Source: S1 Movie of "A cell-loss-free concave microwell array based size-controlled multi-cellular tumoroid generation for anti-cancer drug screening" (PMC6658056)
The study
The authors make a PDMS array of concave microwells (about 1 mm in diameter) from a laser-carved acrylic master, and use it to grow three-dimensional tumoroids from human cell lines: A549 lung carcinoma cells and HUVEC endothelial cells, with or without MRC-5 lung fibroblasts. Neighbouring wells are separated by partition walls about 100 µm wide, designed with a narrow, spiky upper edge.

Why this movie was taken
It is part of the basic test of the array, filmed soon after a cell suspension was applied. The view is a single greyscale panel that looks like transmitted light; no fluorescence colour is visible. The text says A549 and MRC-5 cells were labelled with PKH67 (green) and PKH26 (red) for this test, but which cells are in this movie is not stated. No drug treatment is mentioned. The caption gives 20 min of observation, whereas the text says 30 min; the frame interval is not given, and no clock or scale bar is visible in the first and last frames.

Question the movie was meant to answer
Where are the applied cells relative to the walls and wells, and do their positions change during the observation?

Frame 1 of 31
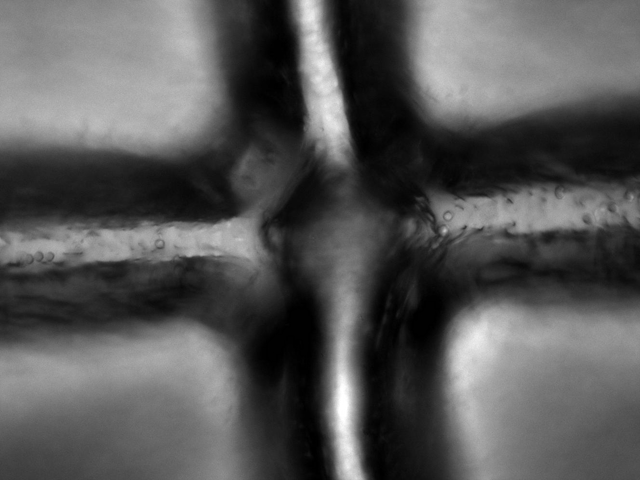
The cells here have just been applied as a suspension and are still single and round, as detached cells are when cortical tension shapes them and they have not spread on a surface. The frame centres on the junction where partition walls separate four concave microwells. Several smooth, round cells lie over the bright crests of the two side arms, including a short row of three on one arm and a looser scatter on the other. Smaller dark, comma-shaped marks along the crest edges are probably roughness in the PDMS, copied from the laser-carved master, rather than cells.

Suspended mammalian cells are slightly denser than medium and typically sink at micrometres per second, so cells landing on a slope should roll or slide to the well floor. There, crowding lets cadherin-type contacts gather them into a tumoroid. A cell stranded on a crest is lost to that aggregate, and could attach where it sits if the surface permits. The movie asks whether gravity and wall shape clear the crests before adhesion holds the cells.

One frame cannot show whether these cells are resting, attached or still falling. The well interiors and the other two arms are out of focus, so cells there cannot be counted, and cell type cannot be told.

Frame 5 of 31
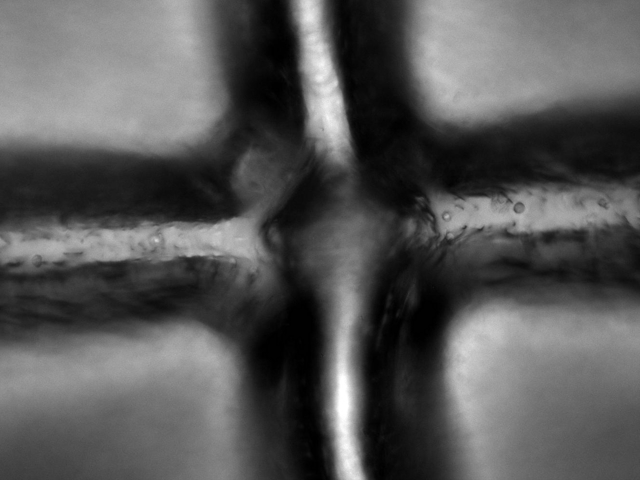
The cells over the crests are being replaced rather than settling in, so most have not adhered, and some already leave over the crest margin. The row of three on one side arm gives way within one frame to blurred, stretched shapes at and below the margin beside it. Later on the same arm, a round cell moves most of a cell diameter straight toward that margin. Non-adherent cells tipping off a steep edge would do this. New round cells keep appearing over both arms; dark or bright centres probably mean different heights, which fits a continuing rain of cells, although drift of the medium could also carry them sideways.

One cell on the opposite arm holds almost the same spot in the last two frames and may have touched down. It is still round, with no sign of spreading. Near it, a faint grainy patch about two cell diameters wide becomes clear and keeps its place. It could be a flattened or broken cell, debris on the PDMS, or something at another depth; the contrast cannot say.

Fewer cells are in focus than at the start, but new arrivals mean the crests are not yet clear. The comma-shaped marks stay put, supporting PDMS roughness. Departing cells cannot be followed into the blurred wells.

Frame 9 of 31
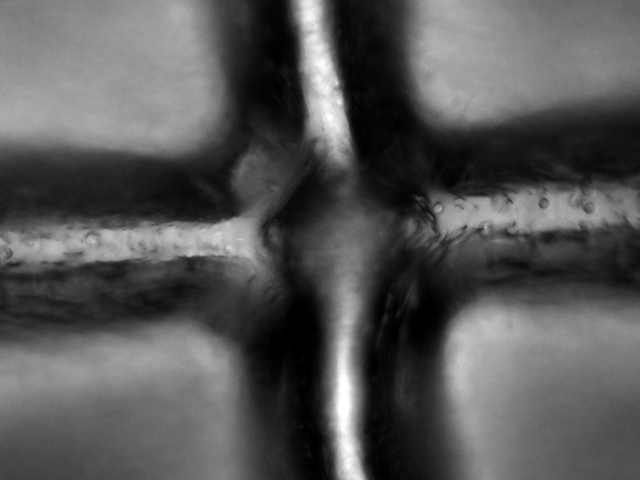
The suspension is still delivering cells over the walls, and the crests are shedding most of them. On the first arm, the cell that was nearing the margin gives way to a dark, stretched mark on the wall flank just below, so it has probably tipped off and is seen distorted through the slope. Along that arm, nearly every frame shows round cells in a new arrangement, including two side by side at the junction shoulder that are gone one frame later.

On the opposite arm, the cell I suggested had touched down moves about one cell diameter to the crest margin and is not seen there again. Sharp cells become fewer midway through, then return. Farther out, one cell of a close pair keeps within about half a cell diameter through all four frames, so it is the best candidate yet for a resting cell, although its round outline shows no integrin-based spreading. The grainy patch also stays in place.

The number in focus shows no steady fall, so the supply above is not exhausted. Cells sinking at a few micrometres per second would take about ten minutes or more to clear a few millimetres of medium. A few cells can be matched between frames, and those that move go toward a crest margin, which favours sliding, though local flow remains possible.

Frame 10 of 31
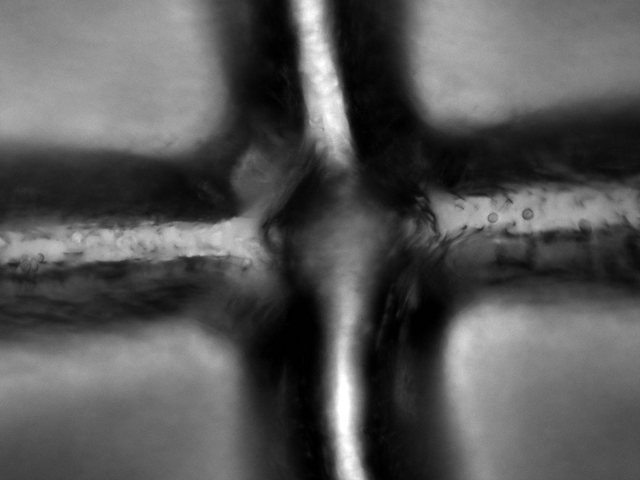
The crests are still failing to hold cells, and the cell that had rested longest has now probably slipped. On the opposite arm, that cell's place is empty, while a similar cell lies about one and a half cell diameters away at the crest margin, partly stretched across the edge. It is probably the same cell tipping toward the well, although a fresh arrival would look alike. The cell at that arm's junction shoulder is also gone, and two sharply rimmed round cells now lie in mid-crest. So resting for several frames did not mean adhesion.

On the first arm, round cells now lie along the crest's edge, in a small cluster farther out and one close to the junction. Non-adherent cells would be expected to gather briefly at such margins before rolling off. Bright-centred, softer cells over the same crest are probably still above it.

No round cell shows spreading, and the continuing arrivals mean settling is not finished. Only the grainy patch on the opposite arm, whose identity is unclear, keeps its place.

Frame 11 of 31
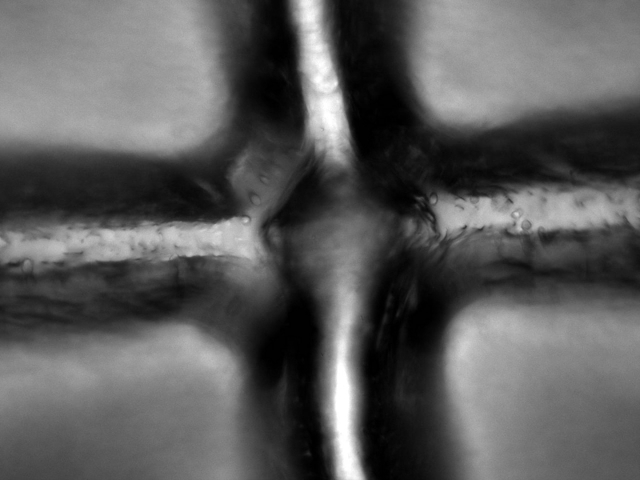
Cells are still passing over the walls without being held, and several now lie on the slopes beside the crests. Round to oval cells form a loose file from the end of the first side arm onto the smooth sloping facet at the junction corner. Single cells have crossed this facet before, but the file is the fullest yet. It could mean that they share a path down the facet or a local current, but a single frame gives no direction.

On the opposite arm, two nearly touching cells, one bright-centred and one dark-centred, are probably at different heights. Stretched marks lie at the margin and on the flank below them, which fits cells tipping off, although some could be distorted images of cells still on the crest. Another cell lies at the junction shoulder.

At the far margin of the first arm, one cell is drawn out across the edge rather than round, so it is more likely slipping off than staying put. The lighting of the whole scene also steps slightly, which may mark a break in the recording, so cells should not be matched to the frame before.

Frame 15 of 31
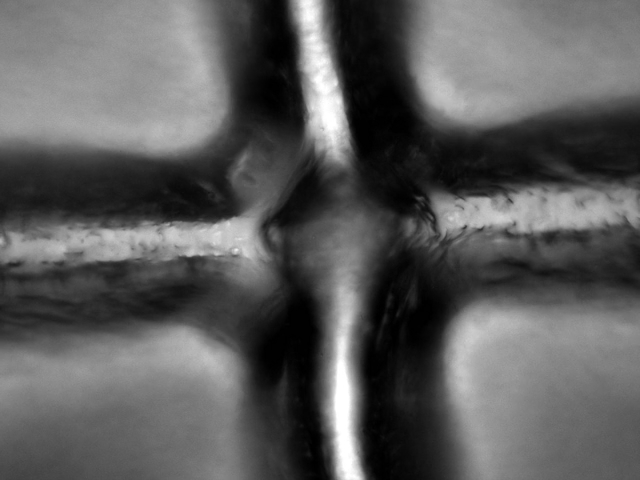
The crests are shedding cells, and several short paths now lead toward the wells. The file on the junction facet shifts together by the next frame, leaving blurred ovals farther down the slope. Later another blurred oval appears there and moves about half a cell diameter wellward. Loss of focus along with displacement fits non-adherent cells sliding down the wall under gravity, though a local current could also carry them. On the opposite arm, a bright-capped cell at the crest margin becomes a dark, stretched shape on the flank one frame later, probably as it tips over the edge toward a different well.

On the first crest, two bright-centred cells become more dark-rimmed at nearly the same places, probably because they sink through focus. One may then drift along the arm, and neither remains by the end. A bright-centred newcomer near the junction moves about half a cell diameter toward the crest margin.

The opposite arm now shows no sharp round cell, only soft bright blurs that are probably cells still above it. So the supply may be thinning, but it is not over. I see no spreading, and the grainy patch is unchanged.

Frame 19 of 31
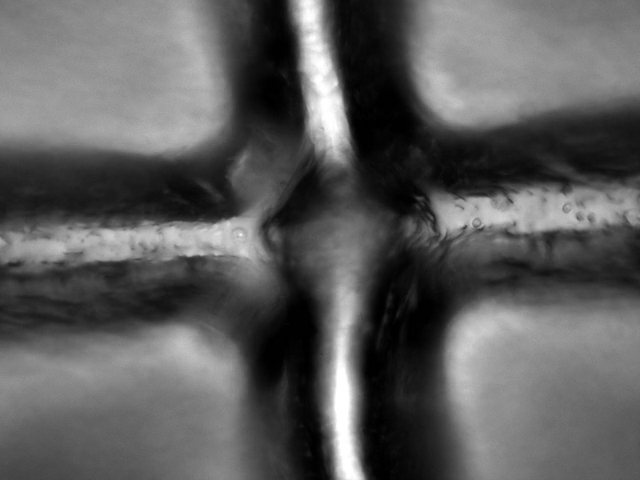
The crests keep shedding cells, and one cell can now be followed down a slope. The blurred oval on the junction facet does not simply vanish: it fades while moving about three cell diameters wellward over three frames, the course expected of a non-adherent cell sliding deeper and out of focus. The bright-centred cell that was nearing the first arm's margin appears next as a small capped, stretched shape just over the edge, then is gone. That crest stays clear of sharp round cells until a single bright-centred one arrives at the junction shoulder.

The opposite arm, nearly empty before, gains a few cells and then at least five, so the thinning was another lull. Bright-centred cells are followed by dark-rimmed ones within about a cell diameter, which fits sinking through focus onto the crest. Other cells lie stretched over both margins of this arm, as if leaving toward both neighbouring wells.

One round cell keeps within about half a cell diameter for three frames and may be resting, but it has not spread, so adhesion is unproven. Uneven arrivals between arms probably reflect patchy suspension or local flow. The well floors remain out of view.

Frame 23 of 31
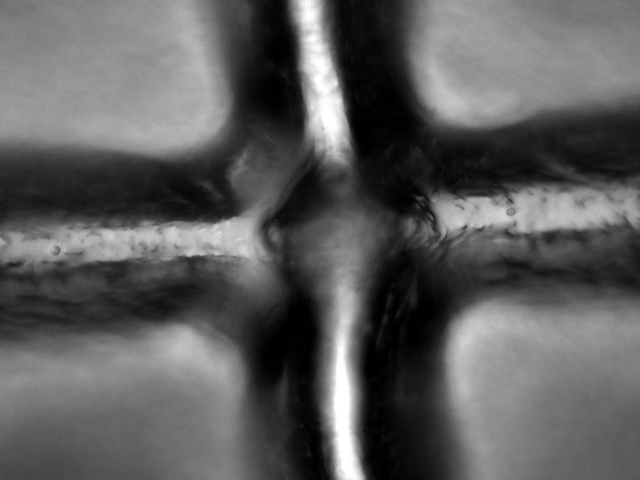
The crests now shed cells down several slopes at once, so even the longest-staying cells are not anchored. On the arm that held at least five, the outer group splits. The resting candidate moves steadily off one margin, about three to four cell diameters over four frames, while its two neighbours are replaced by marks at the other margin and on the flank below, which then creep wellward. On the junction facet, a new oval slides about two and a half cell diameters toward a third well.

Two round cells remain on the crests. On the opposite arm, nearer the junction, one creeps about one and a half cell diameters outward. On the first arm, a newcomer nearly holds its place for three frames, then also shifts outward. Movement down different slopes in different directions argues against one uniform current and favours gravity, although diverging local flow is not excluded. Both crest cells and the facet cell take their longest step in the last interval, so the frames are probably unevenly spaced in time.

A blurred ring, probably a cell above focus, appears and vanishes. Both remaining cells are round, so neither shows firm adhesion. The grainy patch loses its lower part as the outward-creeping cell passes it, so it may be loose material.

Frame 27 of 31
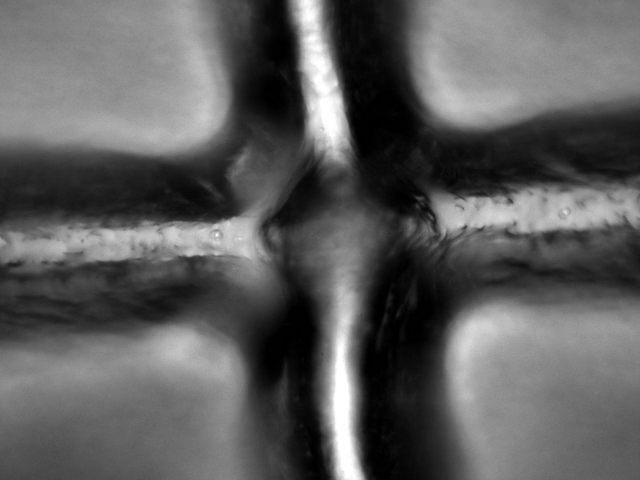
The crests clear cells while they are still round, and one cell can now be followed from wall top to wall flank. On the first arm, the followed cell creeps slightly outward but mainly sideways to the crest margin. One frame later it is gone from the crest, and a bright cap at the edge continues into a dark, stretched shape on the flank just below. A non-adherent cell tipping off the ridge would do this, though its arrival on the well floor is out of view.

On the junction facet, two blurred ovals slide toward the neighbouring well, each by about one cell diameter over two frames. On the opposite arm's flank, marks left by the outer group creep farther down. The round cell on that crest moves slightly outward and toward the opposite margin, then disappears. Slow departures down several differently facing slopes favour gravity over one uniform current.

A bright-centred cell now lies on each arm, one near the junction and one about four cell diameters beyond the lost cell, with fainter round shadows nearby. These are probably newcomers, so sparse settling continues. Shading changes across all the wells in this last interval, so a longer gap or an optical change is possible there. No round cell shows spreading.

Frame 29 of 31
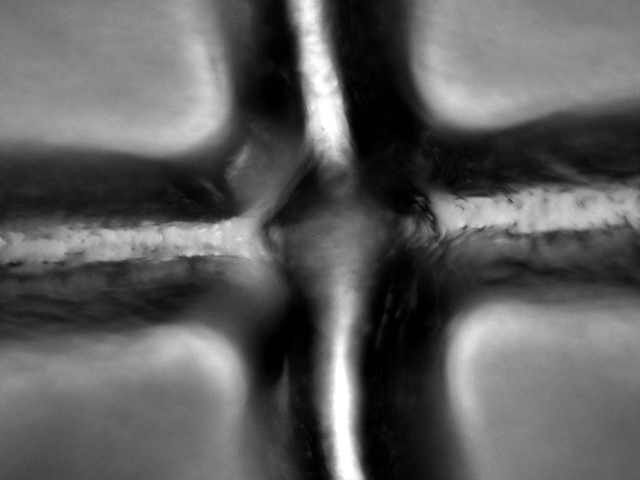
The crests are now free of sharp round cells, but they are not entirely empty. The two bright-centred newcomers are both gone by the next frame. On the opposite arm, a small stretched shape lies at the margin of the junction shoulder in the first frame and is gone in the second, as if a cell were tipping off the edge. Farther along, a soft grey oval about one cell across stays in nearly the same place in both frames. It is probably a blurred cell, and whether it rests on the wall cannot be told. The grainy patch beside it has shrunk further.

No cell is seen spreading, which fits cells that never made firm integrin-based contact with the PDMS. The newcomers' paths were not caught, so rolling off the ridge and being carried away by flow both remain possible. The supply from above has probably become sparse, as expected once most cells have sunk past the wall tops, but earlier lulls refilled.

In one well, the corner facing the junction brightens until its rim looks smooth. Shading changes around the other wells and along the walls as well, so this is more likely optical than cells leaving that slope. The well floors remain unreadable.

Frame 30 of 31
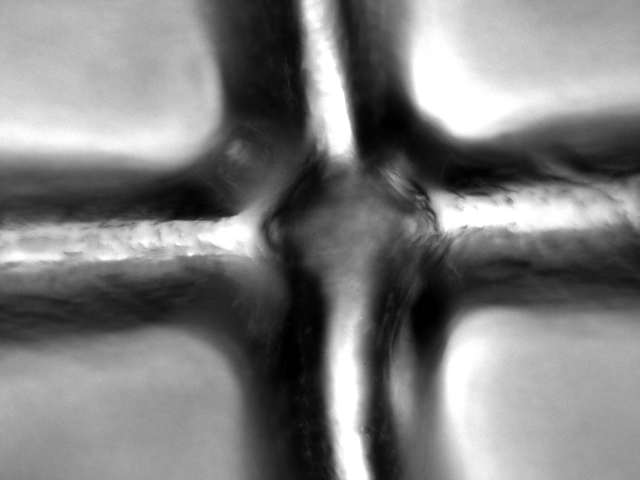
The crests show no recognisable round cell, so nothing seen here contradicts a suspension that has mostly sunk past the wall tops. The evidence is weak, however. Shading changes abruptly on all the wall flanks and wells at once while the crests barely move, which points to a change in illumination or optics, or a break in the recording, rather than cell movement. Much of the opposite crest is so bright that a resting or flattened cell could be hidden. The grey oval seen there before, and the shrinking grainy patch, can no longer be made out, but whether they left or are washed out is unclear. Lack of attached cells on the walls therefore cannot be concluded from this frame alone.

A blurred bright oval on one junction facet lies where a streak was before, so it is probably the facet's own highlight, though an out-of-focus cell cannot be excluded. The bright well corner has also lost its highlight, which strengthens an optical cause for its earlier change. Collection on the well floors remains unseen, and flow at the break could have removed the last cells.

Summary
Freshly suspended cells are round, slightly denser than medium and not yet spread, so gravity should bring them down before adhesion proteins can anchor them. On a narrow wall top they should roll or slide into a well, where crowding favours aggregation. Times in minutes cannot be given: cells moving down different slopes take their long and short steps in the same intervals, so the frames are probably unevenly spaced.

At the start, single cells lay over both side arms of the wall junction. Through frame 10, most cells in focus were soon replaced, with no steady fall in number, though one kept its place for four frames before probably slipping. From early on, cells moved to the crest margins and onto the flanks (frames 4-6 and 12-13). Ovals slid down a junction facet (frames 11-18 and 20-26). In frames 19-26 a group on one arm split toward two wells, and on the other arm a cell crept to the margin and tipped onto the flank. By frames 28-29 no sharp round cell remained on the side arms. No round cell was seen to spread.

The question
The movie answers the question in large part. Cells lay over the wall crests at first (frame 1), and their positions changed throughout (frames 1-28). Cells that could be followed moved along crests, over margins and down facets or flanks toward wells on different sides, which fits gravity on a ridge better than one uniform current. The walls therefore do not retain most cells. This agrees with other PDMS concave wells, whose makers report that with narrow wall tops most seeded cells fall into the wells (PMC4981302).

Clearance is not proven complete. A soft grey oval and a shrinking grainy patch remained on one arm in frames 28-29. Frame 30 follows an abrupt optical change that washes out that crest, and the last frame only repeats it. The other two arms are blurred and the well floors unreadable, so final collection is inferred, and local flow could have helped.

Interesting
1. Cells crept by a fraction of a cell diameter to about one and a half diameters per interval, on crests and slopes facing different ways. Near-wall drag, a shallow slope or brief weak tethers may slow them. The motion is clear but its speed and cause are not. Compare density-matched beads, passivated and protein-coated PDMS, and tilted arrays, with time-stamped fast imaging.

2. A grainy patch about two cell diameters wide stayed on one crest from about frame 4, and its edge drew back from frame 23. It could be a flattened or broken cell, debris, or something at another depth. Confidence in its identity is low. Use membrane and viability dyes with focal stacks.

3. Cells in focus came in bursts and lulls that differed between arms. Patchy suspension, small clumps or local flow could cause this, and would make starting tumoroid sizes uneven, but uneven frame spacing may contribute. Count labelled cells per well after different mixing, with tracer beads to map flow.

4. Cells sometimes lay in rows or close pairs (frames 1, 6-9 and 11). Early cadherin contacts or incomplete dissociation are possible, but chance overlap at different heights is equally plausible. Use confocal tracking, with and without calcium chelation or cadherin-blocking antibody.

